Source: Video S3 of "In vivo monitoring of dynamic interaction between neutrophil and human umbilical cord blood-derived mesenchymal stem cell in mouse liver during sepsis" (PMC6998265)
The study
The authors inject human umbilical cord blood-derived mesenchymal stem cells (hUCB-MSCs) into mice, give lipopolysaccharide (LPS) to model sepsis, and use two-photon intravital imaging of the liver to study neutrophils and the injected cells.

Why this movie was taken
It is the hUCB-MSCs + LPS condition, one of a set with control, LPS-only and hUCB-MSC-only mice. The liver of a living, anaesthetised LysM-GFP+/− mouse is filmed. Green is endogenous GFP, which the paper uses to mark neutrophils; red is CellTracker CMTPX, loaded into the hUCB-MSCs before tail-vein injection. No other colour is assigned. Cells were given 24 h before intraperitoneal LPS (0.5 mg/kg), and imaging was done 6 h after LPS. Single panel. By the methods, stacks were taken at 1 µm intervals at a depth of 40 µm, every 60 s. The printed clock runs from 00:00:00 to 00:33:00 (33 min). Scale bar 30 µm.

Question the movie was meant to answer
How many neutrophils are in the liver field in this condition, where are they relative to the labelled cells, and how do both behave over time?

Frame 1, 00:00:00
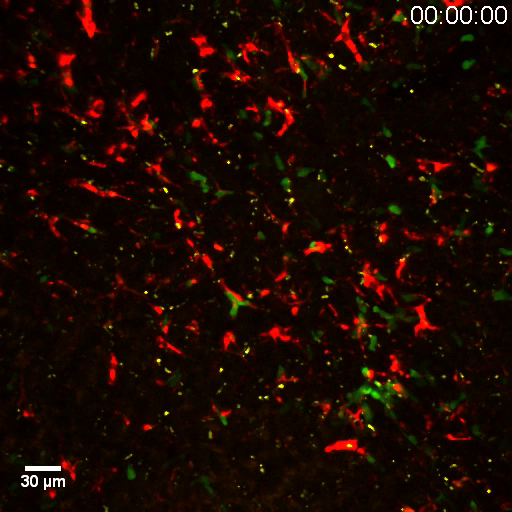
The liver's sinusoids are narrow, slow-flowing capillaries lined by fenestrated endothelium and patrolled by resident macrophages, the Kupffer cells. In other liver studies, LPS activates these cells, and neutrophils then lodge in the sinusoids, where they arrest or crawl, partly by CD44 binding to hyaluronan. MSCs are reported to temper such inflammation through secreted factors. The experiment asks whether that shows in neutrophil number, position and movement.

Six hours after LPS, neutrophils are already in the tissue: several dozen GFP-positive cells, mostly single, rounded or elongated and about 10 µm long, as expected of cells confined in capillaries. They are unevenly spread, with one dense, bright cluster among CMTPX-positive cells. Elsewhere, a Y-shaped GFP-positive cell or group lies along a CMTPX-positive process, probably at a sinusoid branch; contact cannot be proved here.

CMTPX-positive bodies are numerous, and many are branched or spindly. They may be MSCs moulded to the vessels, but intravenous MSCs largely lodge in the lung and many die within a day, so Kupffer cells that engulfed labelled material could look the same. LysM-GFP can also mark monocytes and macrophages. The small specks in both channels are probably autofluorescent granules such as lipofuscin. One frame cannot separate crawling from arrested neutrophils.

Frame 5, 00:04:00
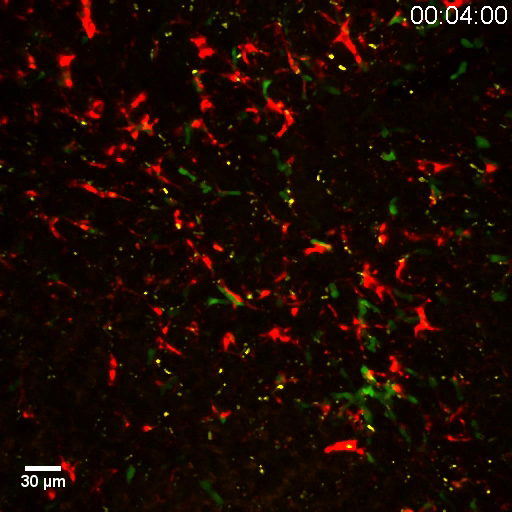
The neutrophils are crawling and changing shape rather than all being arrested, while the CMTPX-positive bodies hold their outlines and positions, so tissue drift does not explain the movement. One neutrophil travels along the hooked CMTPX-positive body and past its end, covering about 25 µm in four minutes. That roughly 6 µm/min fits integrin- and actin-driven crawling and is far slower than blood-borne transit.

Others stay nearly in place while remodelling. One rounded cell stretches along the edge of a CMTPX-positive body, and another becomes a thin rod, as if squeezed into a narrow sinusoid. The Y-shaped group loses its downward stem and extends a side arm, either one cell changing course at a branch or two cells parting. Proximity to a labelled body therefore does not always mean capture.

The dense cluster persists with shifting edges, perhaps a local chemoattractant focus. Neutrophil number shows no clear change. The immobility of the CMTPX-positive bodies fits both lodged MSCs and sessile Kupffer cells.

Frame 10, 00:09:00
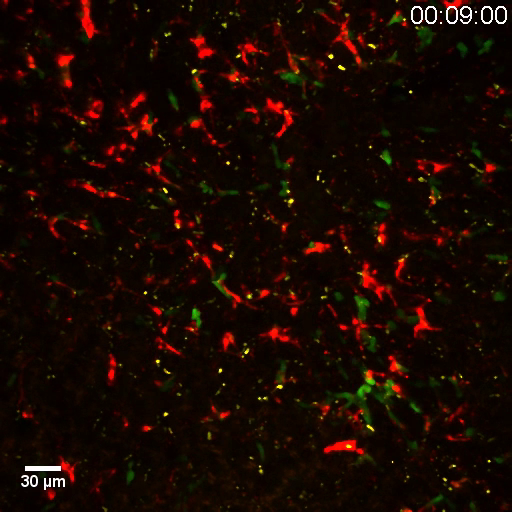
Individual neutrophils are migrating independently between brief stops, and contact with a labelled body does not reliably hold them. The Y-shaped group now resolves as two cells: one crawls about 20 µm away, mostly in the first three minutes, then slows and becomes more compact near other CMTPX-positive fragments, while its partner slides about 10 µm along the process, its front advancing and its rear letting go, so it uses the labelled process as a track rather than simply sticking to it. Another neutrophil extends a forked front beside a CMTPX-positive body, then leaves it, covering about 30 µm in five minutes. The neutrophil by the hooked body turns sideways and stalls near a different labelled cell.

On one compact CMTPX-positive body, a stretched neutrophil rounds up and shrinks to a small GFP spot. It probably slipped behind the body or out of the imaged depth; engulfment is possible but not shown.

The dense cluster remains, rearranging internally, so its attractant or adhesive focus probably persists. Some neutrophils appear and others vanish elsewhere, with no clear change in number. The labelled bodies still do not migrate.

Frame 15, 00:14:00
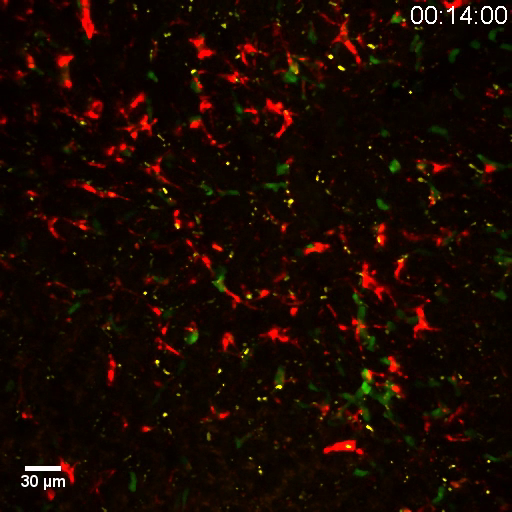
The neutrophils keep patrolling in a stop-and-go way, and each seems to switch between stretched and rounded states as adhesion and traction change. One near the upper labelled bodies travels steadily for about 27 µm in five minutes, faster than the neutrophil that parted from its partner at the process. That cell creeps some 18 µm, narrowing into a rod and then rounding up against a CMTPX-positive fragment. Its former partner stays at the process but pulls in its long end, so adhesion there is lasting while shape remains dynamic. The neutrophil that came from the hooked body has stopped wandering: it stays within a few micrometres of the labelled process it reached, and a second GFP-positive shape now overlaps that process beside it.

On the compact labelled body, a dim GFP-positive shape appears off one end, and a spot then shows again over the body while the dim shape is still there. Two neutrophils, or one partly hidden behind the body, would explain this better than engulfment.

The dense cluster becomes smaller: several radiating arms retract or leave, and its bright GFP area falls by about a fifth. Departures there are outpacing arrivals, but its core persists. Neutrophil number in the whole field shows no clear trend, and the labelled bodies remain sessile.

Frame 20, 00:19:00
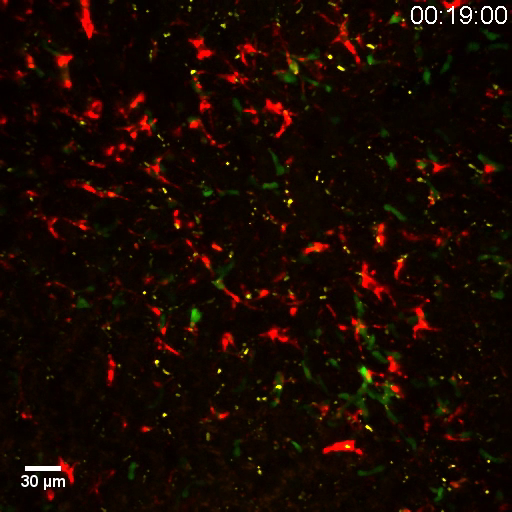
The neutrophils are still crawling, and one now reverses. The neutrophil that had rounded up against a CMTPX-positive fragment narrows, slides back alongside it and becomes compact again about 18 µm away, close to where it stood ten minutes earlier. It is therefore shuttling back and forth past this fragment rather than passing by, as a cell might when patrolling one short stretch of sinusoid or sampling a local cue. Its former partner stays on the process, while the dim arm that already reached out from it lengthens sideways; the arm may be part of that cell or a second, dimmer one.

On the compact labelled body, a small GFP spot briefly brightens at one edge, then fades there while GFP overlap grows on the body's other side, favouring a neutrophil moving across or behind it. The dim shape off the body's end is still present, so probably more than one cell is involved.

The dense cluster holds its bright core and slender arms and barely changes in area, so it has not regained what it lost. GFP signal instead keeps building around the upper labelled process. An elongated neutrophil also comes into view near the cluster within about a minute, perhaps from another depth. Overall number shows no clear trend, and the labelled bodies remain sessile.

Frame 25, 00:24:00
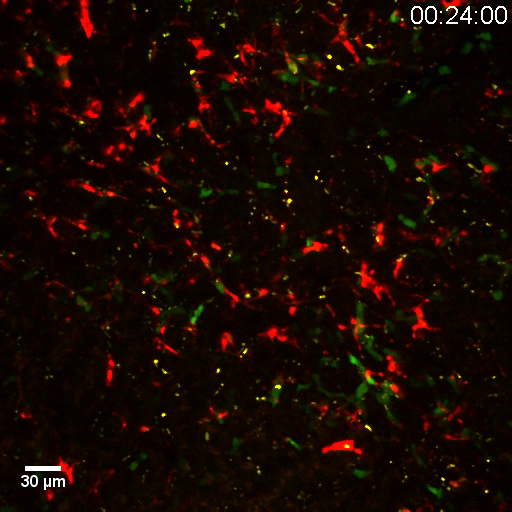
Polarised crawling now reaches the dense cluster's core. The bright neutrophil there stretches for several minutes, pushing its front about 12 µm outward while the other end still overlaps a CMTPX-positive body, as if the rear adhesions had not yet released. The earlier "persistent bright core" was thus at least partly a mobile cell, not a fixed mass, though two overlapping cells remain possible. The cluster's bright GFP area falls by about a quarter over these five minutes, while dim GFP-positive cells gather around labelled fragments on the far side of the long process. Neutrophils are therefore redistributing within the tissue, and whatever held the cluster may be weakening.

Away from most labelled bodies, another neutrophil covers about 24 µm, mainly in the last three minutes, so its crawling does not require contact with them. The side arm at the long process separates and moves off as a dim cell of its own, leaving the bright partner compact on the process. The shuttling neutrophil pauses beside its fragment and narrows into a rod. On the compact labelled body, GFP overlap on one side fades as a rounded signal brightens at the opposite edge, again fitting a neutrophil passing across or behind it.

Total neutrophil number shows no clear trend, and the labelled bodies remain sessile.

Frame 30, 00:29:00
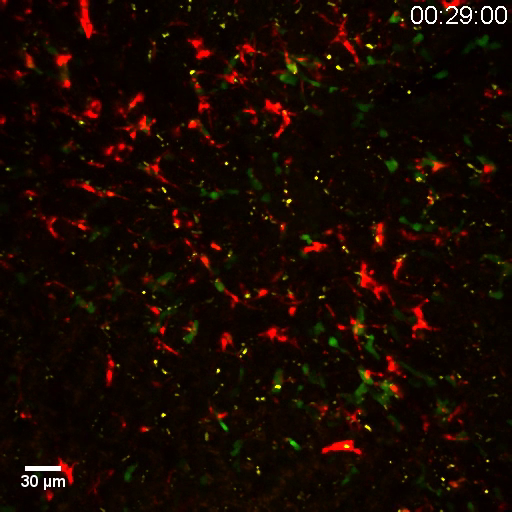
The leading neutrophil at the dense cluster completes its escape: after stretching, it frees its rear and crawls outward, carrying its front about 20 µm further before rounding up with a short trailing tail. This is the expected crawling cycle of front extension, rear release and contraction. GFP signal stays at the CMTPX-positive body it left, so the bright core probably held more than one cell. The cluster's slender side arm also breaks up into separate shorter pieces; the crowded remainder now holds nearly steady, but it is clearly smaller than at the start, so departures have so far exceeded arrivals.

On the compact labelled body, a rounded neutrophil emerges at the edge and remains mostly clear of it, while the GFP overlap on the body disappears, further evidence against engulfment of the whole cell. The shuttling neutrophil curls around its labelled fragment and crosses it a second time, ending about 18 µm away on the side it occupied at 00:14. The one on the long process stays put. Where labelled bodies are sparse, the neutrophil already under way there keeps going for a further 36 µm or so, roughly 7 µm/min, and ends up beside another GFP-positive cell.

Labelled bodies remain sessile, and neutrophil number shows no clear trend.

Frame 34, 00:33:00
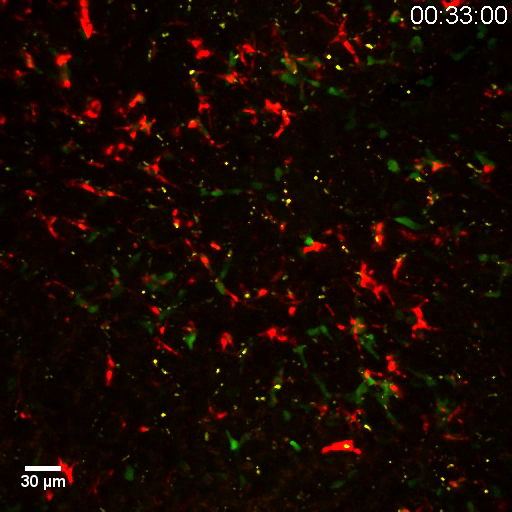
Neutrophils keep remodelling their leading edges to choose new paths. One stretches away from a CMTPX-positive body, frees its rear within about three minutes, and gathers roughly 18 µm away with two arms, as if probing a sinusoid branch. Another lengthens into a rod with a flared, T-shaped front, while a bright rounded cell elsewhere barely moves.

The neutrophil that escaped the dense cluster crawls about 13 µm further and comes alongside a neighbour, with no labelled body between them, so neutrophils also meet away from CMTPX-positive cells. The cluster keeps a crowded core, but its bright GFP area is now only about half of what it was at 00:00, while the gatherings around the upper labelled process and beyond the long process have grown. The shuttling neutrophil stays by its fragment, the neutrophil at the compact labelled body remains at its edge, and the one on the long process stretches a little again without leaving, so some associations outlast others.

Over 33 minutes, labelled bodies stay sessile and total neutrophil number shows no clear trend: the cells redistribute among local gatherings instead of accumulating or clearing. Their crawling shows that neutrophils remain motile here; whether hUCB-MSCs reduce their number or motility requires the LPS-only comparison.

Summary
In the LPS-challenged liver, neutrophils crawl through the tissue, probably along sinusoids, by extending a front, releasing the rear and contracting. At 00:00, about six hours after LPS, several dozen GFP-positive cells are already present, so the movie shows established infiltration rather than its onset. By 00:04 to 00:09, individual neutrophils are moving at about 6 µm/min between pauses, and two that shared a CMTPX-positive process have parted. One slides along the process and stays there to the end; the other reaches a labelled fragment and shuttles past it, back by 00:19 and across again by 00:29. Between 00:09 and 00:25 the dense cluster shrinks, and by the end its bright GFP area is about half the starting value. One bright neutrophil visibly stretches, frees its rear and leaves it around 00:24 to 00:29. Meanwhile other gatherings grow and the field total stays level, so neutrophils redistribute. CMTPX-positive bodies keep their branched outlines and positions throughout. They could be lodged hUCB-MSCs, or resident cells such as Kupffer or stellate cells carrying their dye; in mice given MSCs by vein, label reached the liver by 24 h but no viable MSCs were recovered there (PMC3458305). Nothing here shows which signals guide the neutrophils or whether the injected cells alter them.

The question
Partly answered. About 50 to 60 GFP-positive cells occupy the field at a middle detection threshold, with no clear net change from 00:00 to 00:33; dim cells and cells crossing the imaged depth make an exact count unsafe. Roughly a third touch or nearly touch CMTPX-positive bodies and about half lie more than 10 µm away, at most a weak excess over chance placement. Most visibly crawl, while a few linger: the 00:09, 00:19 and 00:33 frames show both behaviours. Labelled bodies do not migrate. Contact is not proved at this resolution, and CMTPX does not establish living MSCs. The companion LPS-only field shows more than 100 GFP-positive cells, in the direction of fewer with hUCB-MSCs, but one field each with different display brightness cannot establish an effect.

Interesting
1. Two other gatherings grow as the dense cluster thins. Around an upper labelled process GFP-positive area more than doubles, partly because the neutrophil from the hooked body arrives by 00:09 and stays; dim cells also collect beyond the long process from about 00:20. Attractant foci may shift. Moderate to high confidence in the redistribution, low in its cause; tracking cells in the full stacks, then blocking CXCR2 or LTB4 receptors, would test it.

2. GFP signal lingers at a compact labelled body, overlapping it until about 00:23 and emerging as a rounded neutrophil at its edge by 00:26, while a dimmer shape sits off its other end. The body may offer local adhesion or be inspected repeatedly. Moderate confidence, since one cell could replace another; photoconverting that neutrophil and staining for human antigen and F4/80 would identify both partners.

3. A dim, slender GFP-positive cell away from the larger labelled bodies extends early, then barely moves to 00:33. It could be an arrested neutrophil or a LysM-positive monocyte or macrophage. Low confidence on identity; in vivo Ly6G and F4/80 labelling would separate these.

